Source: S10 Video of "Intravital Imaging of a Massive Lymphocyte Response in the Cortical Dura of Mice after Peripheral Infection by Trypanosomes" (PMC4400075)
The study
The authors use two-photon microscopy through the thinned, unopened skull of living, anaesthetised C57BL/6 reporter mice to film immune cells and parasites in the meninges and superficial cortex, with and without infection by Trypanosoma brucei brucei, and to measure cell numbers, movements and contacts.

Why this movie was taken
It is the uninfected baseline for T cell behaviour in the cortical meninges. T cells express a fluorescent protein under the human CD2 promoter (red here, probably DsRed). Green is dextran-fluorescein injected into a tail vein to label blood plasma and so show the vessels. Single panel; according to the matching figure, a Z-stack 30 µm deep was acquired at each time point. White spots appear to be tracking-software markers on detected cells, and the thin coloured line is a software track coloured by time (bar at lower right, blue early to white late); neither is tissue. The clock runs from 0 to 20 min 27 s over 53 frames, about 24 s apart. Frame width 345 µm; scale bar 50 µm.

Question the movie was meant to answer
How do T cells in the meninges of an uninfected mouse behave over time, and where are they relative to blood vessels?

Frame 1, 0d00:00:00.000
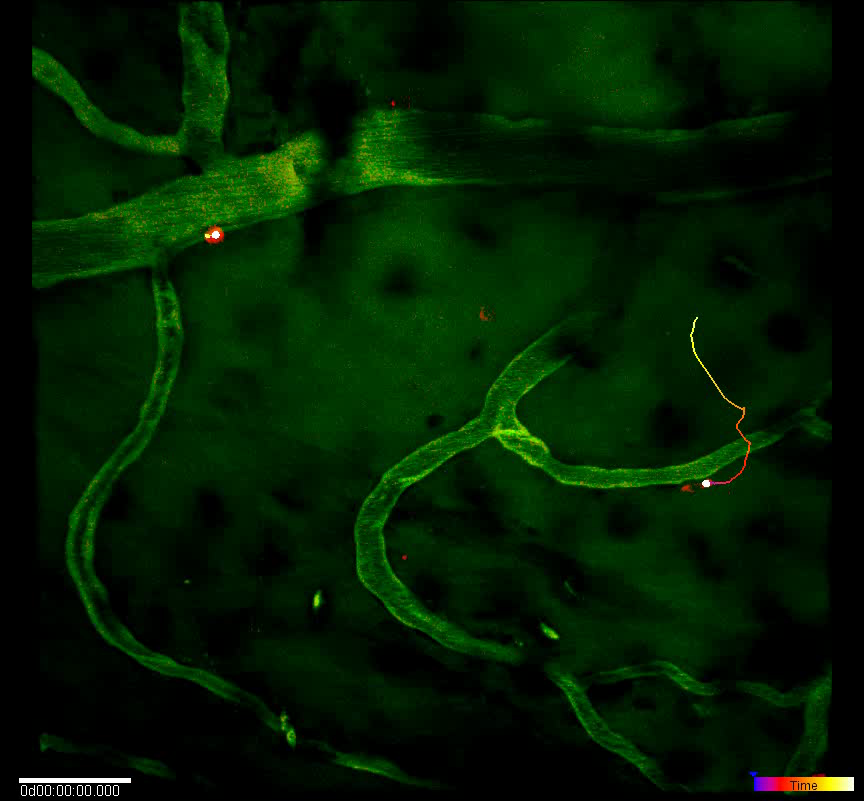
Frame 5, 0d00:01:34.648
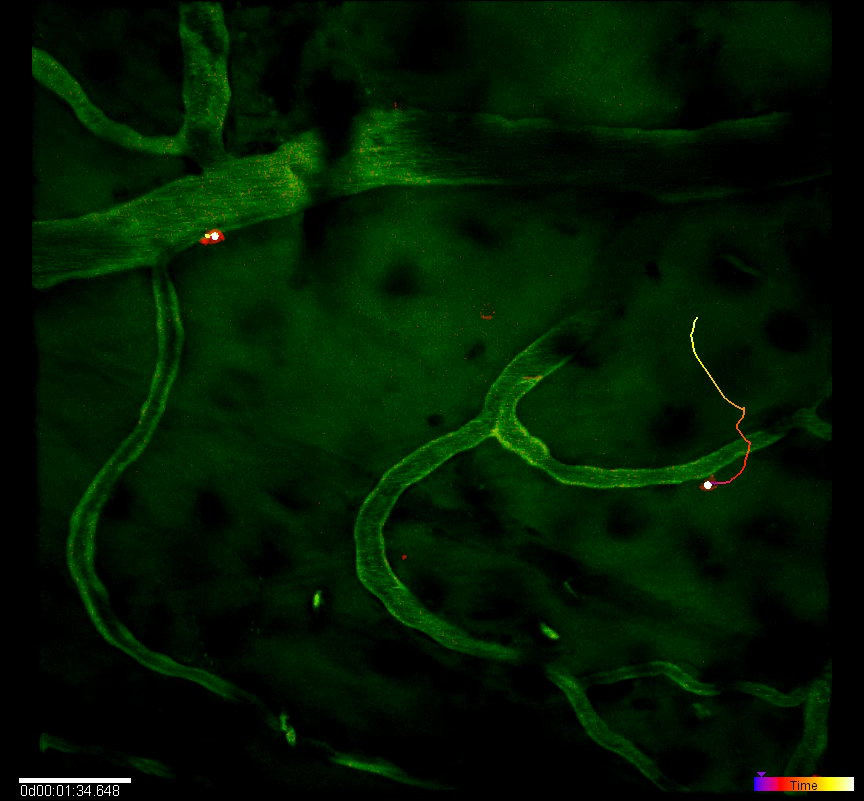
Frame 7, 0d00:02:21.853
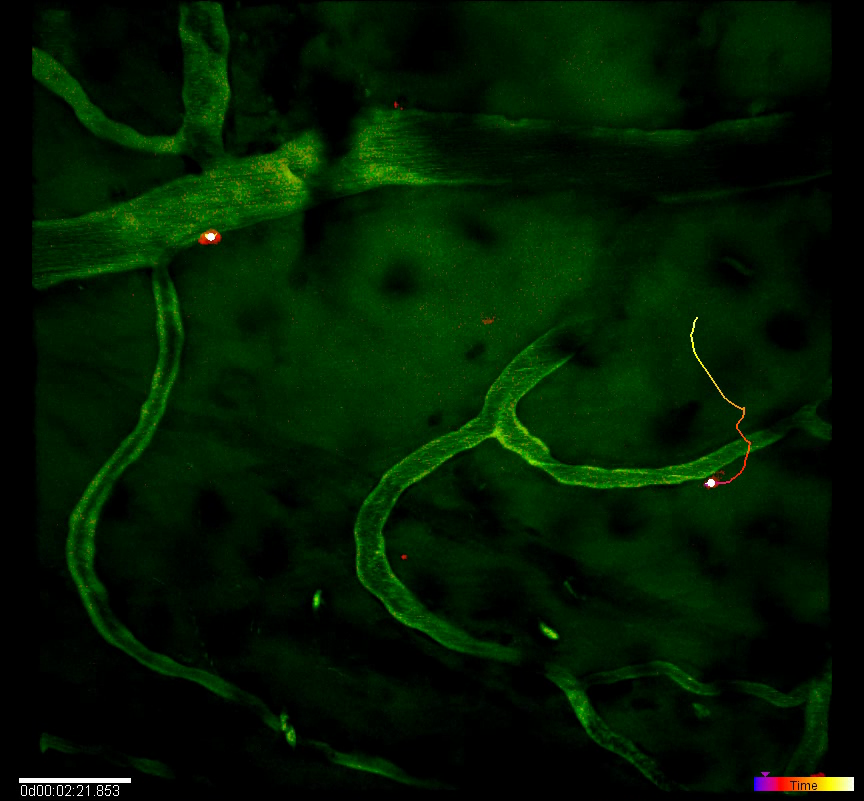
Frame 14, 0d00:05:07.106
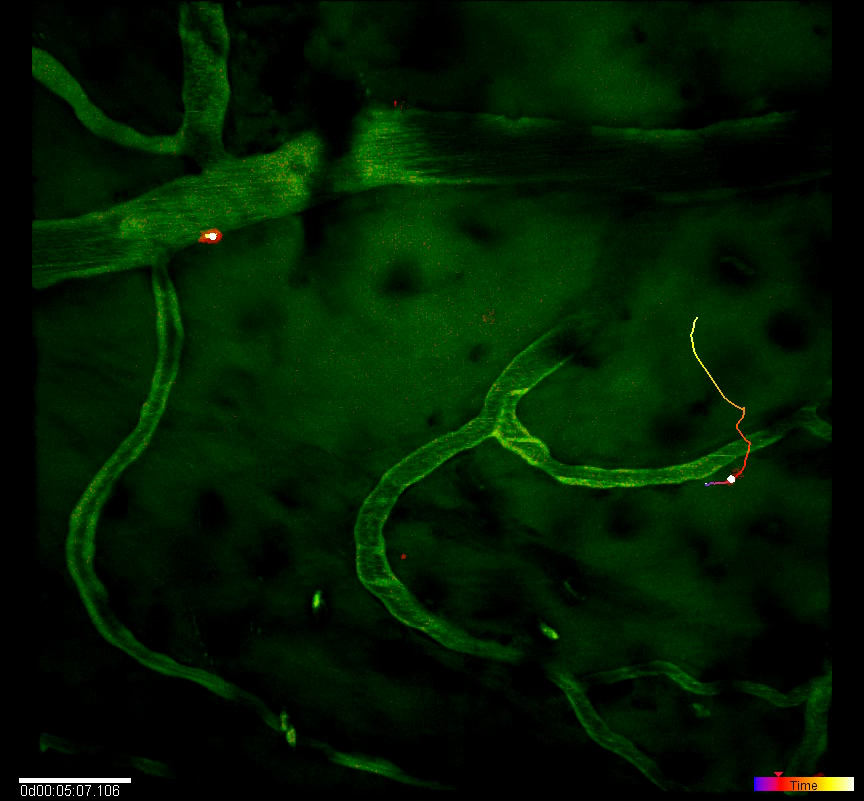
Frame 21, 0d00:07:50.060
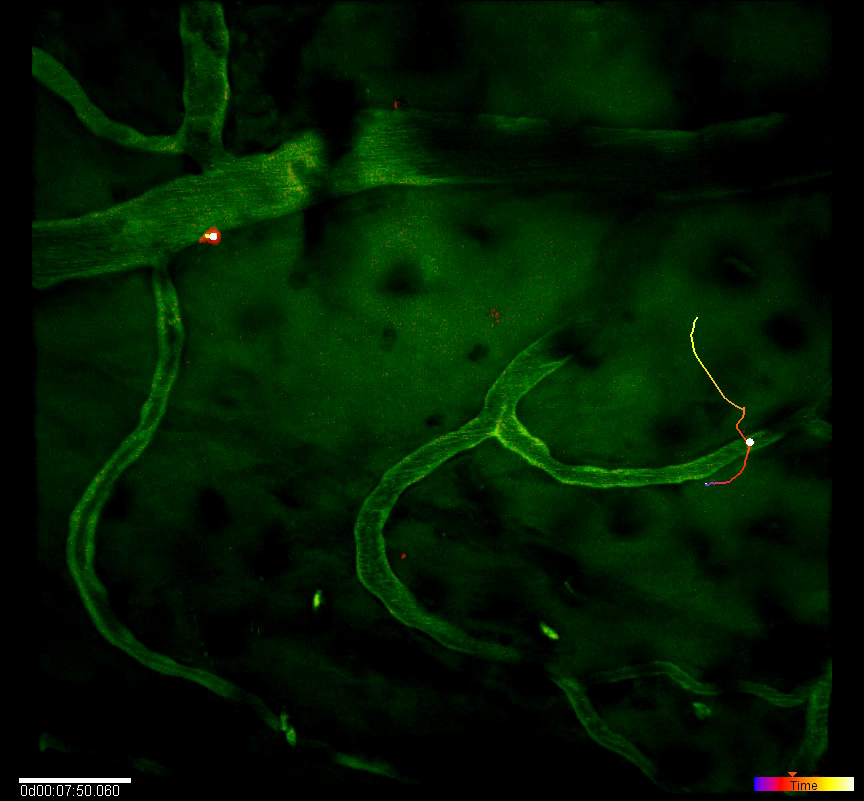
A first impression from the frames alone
Unlabelled dye-excluding bodies migrate through the glowing tissue, some faster than the tracked T cell. Seen: dark bodies about 10 µm across move while their surroundings stay still. They cover about 15 µm in the first 95 s, about 48 µm from about frame 15 to 24 with a turn, and about 18 µm in frames 31-35. Established: cells can appear as negative contrast when dye fills the interstitium. Inference: these are motile leukocytes without the CD2-driven reporter, possibly myeloid cells or reporter-negative lymphocytes. The uninfected field would then hold more patrolling cells than the labelled T cells suggest, and the same dye channel could be used to count them.

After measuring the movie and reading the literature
Dark unlabelled bodies crawl through uninfected mouse meninges
In one film of a healthy mouse's brain coverings, four of five small dark bodies without the T cell label clearly shift position against dye-filled tissue, and the best-followed one crawls round an obstacle faster on average than the only T cell that travelled.

What could not be tested comes first. There is no nuclear label, no depth information and no second reporter, so cell type and layer stay open. The control that could be run was unhelpful: the labelled T cell casts a weak dye shadow in two of six frames and none in four.

The movement itself is real. Five transient dark bodies were examined in this one movie, and four clearly shift. The best, C, appears beside a large fixed dark gap at frame 14, goes round its edge and leaves down and left until frame 25. It covers about 67 µm in 4.3 minutes, near 16 µm/min (positions), while the field drifts less than half a pixel. In a minimum projection it is a string of beads in time order. It is the only body recovered automatically at all thresholds; shuffled frames almost never give such a track at the stricter two. Body A moves 15 µm in frames 2-5. Body E goes from streak to spot to elongated form in frames 32-35, but its automatic track is not above chance. D pulls slowly from a dark patch at 4.5 µm/min, and A2 hardly moves. The bodies are 5-10 µm wide, nearer 6 in three profiles, with no red above background.

Turning, shape change and following an obstacle are leukocyte behaviour, so 'unlabelled motile leukocytes' is the best reading, most strongly for C. Three of five bodies average faster than the T cell's 5.9 µm/min, but one does not, and over matched fast stretches C is only about 1.5 times faster. 'Within tissue' is inferred. No vessel wall is seen along C, and dural vessels are known to leak, but the flow-texture test does not separate vessel from tissue cleanly and A lies over a vessel-like band. T cells with weak reporter also remain possible.

Repeat was not testable: none of five movies opened has a dye-lit interstitium filmed long enough.

The paper does not report these bodies. Fig 6 tracks only labelled T cells, and dye exclusion is used only for leukocytes in vessels. The nearest opened paper shows the same principle, intravenous 70 kDa dextran revealing unlabelled migrating cells, in marrow and lymph node. What is left as new is the site, in few bodies from one mouse. Raw Z-stacks of this recording, then a myeloid reporter with the same dye, would decide.

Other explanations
1. Intravascular crawling (for example patrolling monocytes) in a flat dye-filled lumen or out-of-focus vessel. For: similar kind of movement (established knowledge); A lies over a faint broad band continuing the fork limb; late bright textured wedges near C's path suggest a lumen coming into view; flow-texture test not clean. Against: no wall or streaming along C's path. About 20% for C, 35-40% for A.
2. T cells with weak or silent reporter, below the display threshold. Compatible with all the data; about 25% for any one body. It would remove the idea of a separate cell type but not the motile unlabelled body.
3. Shadows of blood cells in overlying vessels or bone. Against: C stays 12 frames on a slow turning path. Under 3% for C; about 10% for the 4-frame bodies.
4. Drift, focus change or noise. Against: drift 0.4 px or less, shuffle null near zero at the stricter thresholds. Under 2% for C; for E about 15%, since its track is not above chance.
5. Different cells passing through the plane, joined as one: possible at frames 13-14 (excluded from the claim) and in E; unlikely in C frames 14-25.

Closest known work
Nearest opened: PMC8341626, 2021, negative contrast intravital microscopy. Same: i.v. 70 kDa dextran leaks into interstitium, unlabelled cells are dark, interstitial migration and transmigration followed by time lapse; it notes such signal is usually discarded as background. Differs: bone marrow and lymph node. Left as new: only the site, uninfected meninges, with five bodies in one movie.
PMC5595162 (opened), same group's method: dural vessels relatively leaky; lists LysM-GFP and CX3CR1-GFP reporters. No dark-cell tracking in passages read.
PMC10570379 (opened): shadow imaging of brain with dye-filled extracellular space, including cell movement through neuropil; not meningeal leukocytes.
PMC3567047 (abstract only): motile non-neuronal GFP+ cells in meninges and subarachnoid space; positive label.
PMC8485030, PMC5742122 (abstracts only): patrolling monocytes crawling inside vessels, the main rival.

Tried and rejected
Whole-field automatic counting: at the loosest threshold 2 dark tracks is within the shuffle range and bright tracks outnumber dark, so no density is claimed. Linking C to frames 10-13: not used. T cell as positive control for dye exclusion: weak at 2 of 6 frames, none at 4. Flow texture as lumen test: not clean. S14 for extravascular crawling silhouettes: none clear. First claim that C is about 2.6 times as fast: reduced to about 1.5 for matched stretches. Fig 6A tracks as dark bodies: by eye they fit red specks.

